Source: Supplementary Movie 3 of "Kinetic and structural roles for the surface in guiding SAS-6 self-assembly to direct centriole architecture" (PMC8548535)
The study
The authors use high-speed atomic force microscopy (PORT-HS-AFM), kinetic modelling and molecular dynamics simulations to study how purified SAS-6 behaves on a surface. SAS-6 is the main component of the cartwheel, the first structure detected in a new centriole.

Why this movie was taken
It is a close-up from recordings of SAS-6 on mica, used to look at the shapes of individual assemblies. There are no cells. The sample is a Chlamydomonas reinhardtii SAS-6 fragment (head domain plus coiled-coil, without the unstructured C-terminal part), made in bacteria, in buffer on flat mica at 6–10 °C. Each building block is a homodimer: globular head domains with a spoke emanating from them. There is no fluorescent marker; colour shows height, brighter being higher. Single panel, with a printed clock in seconds from the start of recording, running from 0.0 to 38.4 s; scans take about 2.56 s each. Scale bar 20 nm.

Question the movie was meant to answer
What shapes do SAS-6 molecules take on the surface, and do these shapes change over time?

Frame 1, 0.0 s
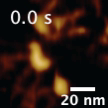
SAS-6 homodimers are the building blocks of the cartwheel, the scaffold that helps give a new centriole its ninefold symmetry. In each dimer, two chains are held together by a coiled-coil spoke, with a pair of globular heads at one end. From other work, heads of neighbouring dimers bind one another reversibly and weakly (PMC4897622). Nine dimers can close into a ring about 23 nm across with spokes radiating outward, and rings stack to form the cartwheel. Here purified protein lies on mica, which keeps it close to a plane where dimers can meet. The experiment asks which shapes these assemblies adopt, and whether they hold them or rearrange from scan to scan.

At the start, SAS-6 is present as small, open assemblies, with no closed ring in view. The clearest is a tall, bent body, roughly 25 nm along its curve, most likely the joined heads of about three dimers forming an arc. A shorter, compact body nearby, about 10 by 15 nm, is probably the heads of one or two dimers, since isolated dimer heads in a companion recording measure only about 8 by 10 nm. Low, thin strands around them are probably spokes lying flat, though I cannot assign each to a particular head. Bare mica beside the arc leaves room for growth or movement, but one frame cannot show either.

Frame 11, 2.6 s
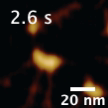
The bent SAS-6 assembly survives as one connected arc but turns and shifts several nanometres within a single scan, so it is held loosely enough on mica to move without coming apart. Its spokes are now easier to assign than before: two thin strands run from its convex side and a fainter third leaves near one end, fanning apart, while the concave side is bare. That is the layout of a ring fragment, with joined heads forming the hub and spokes pointing outward, and it favours about three dimers. The arc's long and short limbs are also more even now, so the head chain may have flexed, although molecular motion during the scan could distort its outline.

The neighbouring compact body is gone from its place, and a similar one lies about 25 nm away. It probably slid or hopped there, but detachment and replacement would look the same. Many strands beyond the arc's concave side have disappeared, consistent with weakly held molecules moving or desorbing. Because these bodies move in different directions, stage drift alone cannot explain the changes.

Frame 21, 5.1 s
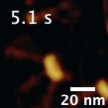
The SAS-6 arc turns back by roughly 40°, close to the orientation it had at the start, while its centre moves on by about 9 nm and the heads stay joined in one tall body. It is therefore rocking on the surface rather than rotating steadily, as expected if mica holds it loosely. Three spokes now fan from its convex side, and the uppermost can be followed for about 30 nm, further supporting a ring fragment of about three dimers. The fan turns in the same sense as the hub but also spreads, the lowest spoke swinging least. The coiled-coils can therefore probably pivot somewhat relative to their heads, perhaps while held by mica. A short stub at the lower end could be part of another spoke, but is too short to assign.

The head chain is straighter and slightly shorter than before. Flexing at its contacts or a small tilt off the surface could explain this, as could motion during the scan. The compact body beyond the arc slides some 10 nm further away, while the one on the opposite side is much lower, perhaps moving or desorbing. A low loop farther off is too small and shallow to call a closed nine-dimer ring.

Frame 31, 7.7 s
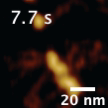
The SAS-6 arc appears to gain material: its tall head body is now about 40 nm long, roughly double its length one scan ago, and straighter than a ring segment. The upper half matches the old arc in size and place, and the added half adjoins its lower end. The compact body that lay beyond that end has vanished from its spot, so it probably slid or hopped over 20 nm and docked, though a molecule from solution is also possible. A lower saddle separates the halves, so they may only abut, without a head–head bond yet.

The three-spoke fan is no longer clear. One strand persists on the old convex side, while new low strands lie on the opposite side. If these belong to the chain, its dimers do not all face outward as in a ring, but they could be separate molecules.

The compact body that had looked low is tall again, about 7 nm away, so it probably moved or was replaced.

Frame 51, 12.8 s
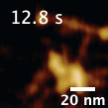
The straight SAS-6 chain does not hold: its junction bends first, then the assembly becomes a branched cluster. At 10.2 s the lower half still touches the upper one but has turned almost crosswise, so their contact is a loose hinge. By 12.8 s a tall body about 20 nm long lies beside the chain, joined near its middle, while a lower limb continues downward. Either the lower half swung alongside or more dimers arrived; the larger footprint favours arrival. Each dimer has two heads, each binding one neighbour, so normal head–head bonding gives chains or rings, not branches. At least one contact is therefore probably sideways packing or overlap.

The spokes also rearrange. A strand about 35 nm long leaves the chain's upper end at 10.2 s and is gone one scan later, when a roughly 25 nm strand runs from the new body toward neighbouring molecules. It may be a spoke of either. No closed ring has formed.

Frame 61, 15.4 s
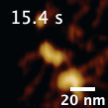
The branched SAS-6 cluster comes apart within one scan, leaving two tall bodies a few nanometres apart, with only a faint low strand near the gap. The upper one is about 20 nm long, against roughly 33 nm for the whole chain before, while the lower one is a hook, open on the side away from its partner. The hook's left limb sits where the chain's lower limb was, so that limb has probably switched partners, leaving the upper heads and bending into line with the neighbouring body. The two bodies together cover about a fifth less area than the cluster did, so a dimer or two may have left, or heads may overlap. I cannot exclude reshuffling by the scanning tip. A split here supports the idea that these contacts were weak.

The hook resembles a ring fragment again: low strands, probably spokes, spread from its convex side. Its head ridge bends on a circle about 13 nm across, close to the roughly 15 nm of a closed ring's ridge in a companion recording, so its bend could be the normal ring angle, although it is tall enough that some heads may overlap. Two strands extend from one side of the upper body, suggesting at least two dimers. The earlier strand to the neighbouring molecules is gone, and no ring has closed.

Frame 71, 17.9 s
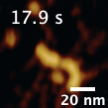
The SAS-6 assemblies touch again within one scan, giving a shallow S of two segments that bend opposite ways. The tight hook has opened into an arc about 30 nm long, curved like part of a circle some 20–30 nm across, so about four or five dimers now form an arc more open than a closed ring. The total head area is nearly unchanged from the previous scan, so the same pieces have probably rejoined. The arc's height is also more even, which favours some overlap of heads in the hook before it opened. A compact, lower body now sits just inside the arc, near the hook's former left limb. It is probably a dimer that was left behind, though a newcomer is possible.

A low saddle separates the arc from the straighter upper body, so a true head–head bond is uncertain. Low strands, probably spokes, point away from the arc's convex side and from the opposite side of the upper body. If the segments are bonded, one probably lies flipped relative to the other, and such a chain could not close into a ring unless its junction broke or twisted.

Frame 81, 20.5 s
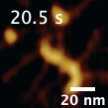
The SAS-6 assemblies have merged into one continuous S-shaped chain, about 55 nm along its curve. The saddle between the two segments is partly filled and the head ridge runs smoothly through it, so a true head–head bond is now more likely than mere contact. In a companion recording, an opened ring, presumably of nine dimers, measures about 43–50 nm along its heads and covers a slightly larger area, so this chain probably holds about eight dimers, nearly enough for a whole ring. The upper segment has also bent, and the two halves now curve in opposite directions, the lower one more strongly.

The spokes support this: two long strands leave the convex side of the upper half, one about 30 nm long, and others leave the opposite, convex side of the lower half. Fainter strands on the upper half's concave side may belong to neighbours. The S therefore fits two arcs joined in flipped orientation, a shape that cannot close as it stands.

The compact body inside the arc is gone. It may have docked at the junction, where a slight bulge remains, or slid away or desorbed.

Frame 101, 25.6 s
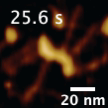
The SAS-6 chain keeps its S shape for two more scans but shortens, from about 55 nm to 43 nm along its curve. Its head area barely changes at 23.0 s and then falls by about a quarter at 25.6 s, so it has probably lost about two dimers in that last scan, leaving about six. The inward-curling end of the lower arc is already out of view at 23.0 s, when that arc straightens, and the lower arc is shorter by 25.6 s, so loss from that end is likely, although overlap or motion during the scan could account for part of it.

The junction pinches to a lower neck at 23.0 s and largely refills by 25.6 s, so this contact is the chain's weak point, but it holds or quickly re-forms. The upper half is now taller and broader than the lower, perhaps from overlapping heads.

The spokes strengthen the flipped-arc reading: two strands about 30 nm long and a fainter third fan from the lower half's convex side, while another leaves the opposite side of the upper half. Beside it, a diffuse patch replaces a discrete strand, probably a spoke swinging during the scan.

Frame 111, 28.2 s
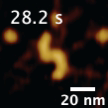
The SAS-6 chain holds its S shape and sharpens it, with both halves bending into more ring-like arcs that curve in opposite directions. Each half now bends on a circle about 15–18 nm across, close to the head ridge of a closed ring in a companion recording. The chain is longer again, by about 5 nm, yet its head area stays about a fifth below that of the full S at 20.5 s. The dimers lost earlier have therefore probably not come back, and about six remain. The upper half is longer and no longer taller than the lower, so heads that had overlapped or tilted probably spread back onto mica. The lower end curls inward again.

The junction bends into a sharper step but stays joined, for a fourth consecutive scan, so it is flexible yet persistent. The compact body to the left barely moves, so drift does not explain the reshaping.

Spokes are harder to see: the long strand below the upper half is gone, and the lower half's fan is reduced to faint pieces. They are probably swinging or lifting off mica, since the head chain remains intact.

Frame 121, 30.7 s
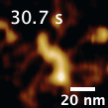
The SAS-6 chain stays in one piece for a fifth scan, but its flipped junction relaxes: the sharp step becomes a smooth bend and the upper half straightens. Its length is about 50 nm, little changed, but its head area grows by nearly half, mostly through a broader and taller ridge in the junction and lower half. Flexing alone would not add area, so more dimers have probably joined, lying partly over or beside the chain, although their arrival is not seen.

The lower end is now the tallest point and has broadened into a foot. An arriving dimer may be partly lying over the end heads, or those heads may have tilted up off mica. This peak is local, because the rest of the chain rises less.

Low strands reappear on both sides. Some leave the upper half's outer side and others the lower half's convex side, again fitting opposed arcs, and supporting the idea that spokes had swung or lifted rather than been lost. Low features brighten across the field and the compact body to the right also looks somewhat larger, so part of the gain may be imaging. The compact body to the left gains a curved extension, probably by meeting another assembly.

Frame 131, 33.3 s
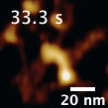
The S-shaped SAS-6 chain becomes a single arc as its upper limb disappears from its place. The remaining head ridge is about 37 nm long instead of about 50 nm and bends one way only, through nearly a quarter turn. The cut lies near the flipped junction, fitting earlier signs that this was the weak point. The head area falls by about a fifth, so roughly two dimers have probably detached or lifted off. The arc still covers as much area as about seven dimers would, more than its length suggests, so some heads probably lie side by side or overlap. The new upper end is blunt and about 16 nm wide, against some 10 nm for a single head chain, so part of the limb may have folded alongside, but it is no taller than the ridge was there before, so stacking on top is less likely. A compact body appears about 25 nm beyond the limb's former tip. It could be the lost piece, or a neighbour that moved.

If the flipped part has gone, the arc could in principle grow toward a ring again. Its lower end remains tallest but loses its foot, so whatever overlaps there has shifted. A strand about 25 nm long approaches the convex side, perhaps a spoke, although it also ends where a neighbouring body has vanished.

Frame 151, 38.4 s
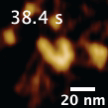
The SAS-6 chain regains its S, then becomes a hook in the last scan. At 35.8 s the upper limb is back across a notched junction, the chain measures about 50 nm and its head area returns to the value before the limb vanished. My earlier reading that it had detached now looks less likely; it probably lifted or folded briefly, although a quick replacement is possible. The compact body that appeared when the limb vanished is still in its place, so that body was not the limb.

By 38.4 s the downward-pointing lower limb and its tall end have gone. The upper limb stays near its place, but the ridge now turns upward into a hook about 44 nm long. Its length and head area are close to those of an opened ring in a companion recording, so it holds about eight dimers. An S cannot become a hook by in-plane bending alone without reversing one arc's curvature, so the junction probably twisted, or broke and rebound differently. The head area drops by an eighth, so some protein may also have left. The large body to the right was already entering, so it is not simply the missing end.

Low strands, probably spokes, fan outward from the hook's left side, as in a ring fragment. Its bend is tighter and less even than a ring's, though also tall enough for overlapping heads, and no ring closes. Over these 38 s, SAS-6 kept reshaping rather than holding one form.

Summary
SAS-6 homodimers join through their heads, and nine of them can close into a ring with spokes pointing outward. The weak, reversible head–head bonds known from other work should let assemblies form and come apart while mica keeps them nearly flat. Here a short arc, probably about three dimers with spokes fanning from its convex side, turned one way and back and shifted from 0.0 to 5.1 s. By 7.7 s it was about 40 nm long, probably after a neighbouring body docked. The chain bent, became a branched cluster by 12.8 s and separated into two bodies at 15.4 s. These touched again at 17.9 s and merged by 20.5 s into an S of about eight dimers. The S shed about a quarter of its head area by 25.6 s, grew broader and taller at 30.7 s, appeared as a single arc at 33.3 s, was back at 35.8 s and became a hook at 38.4 s. No ring closed.

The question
The movie answers the question partly. SAS-6 takes several shapes: short arcs (0.0 s), a nearly straight chain (7.7 s), a branched cluster (12.8 s), an S (20.5–30.7 s, sharpest at 28.2 s) and a hook (38.4 s). These shapes clearly change, often within one 2.56 s scan, although the S lasts for at least five scans. Changing head area suggests that the S also lost and gained dimers while keeping its form. The movie does not show how each change happens. Scans are too slow to separate flexing from unbinding and rebinding or exchange with solution, and motion or the tip may distort outlines. Dimer counts are estimates, scaled to an opened ring in a companion recording and assuming it has nine dimers, and one assembly cannot show how common each shape is.

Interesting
First, the S has spokes on opposite sides of its two halves, suggesting arcs joined in flipped orientation. It holds nearly as much protein as a whole ring at 20.5 s, yet cannot close, so it could be a trap that competes with ring closure. I am fairly confident of the shape, less of the bond. Sharper imaging of spoke directions, simulations of a flipped junction and head-interface mutants would test it.

Second, the S became a hook between 35.8 and 38.4 s. If mostly the same dimers remained, the junction twisted or broke and rebound, which might rescue misjoined chains. My confidence is low, because exchange is possible. Faster scanning, and mutants with stronger or weaker head bonds, could separate these routes.

Third, the final hook bends more tightly than a ring, while other arcs here are more open, so head contacts may tolerate varied angles, and ninefold closure may need other constraints, such as stacking. My confidence is low to moderate, since its tall bend could be overlapping heads. Measuring angles and heights across many assemblies, with and without stacking partners, would help.

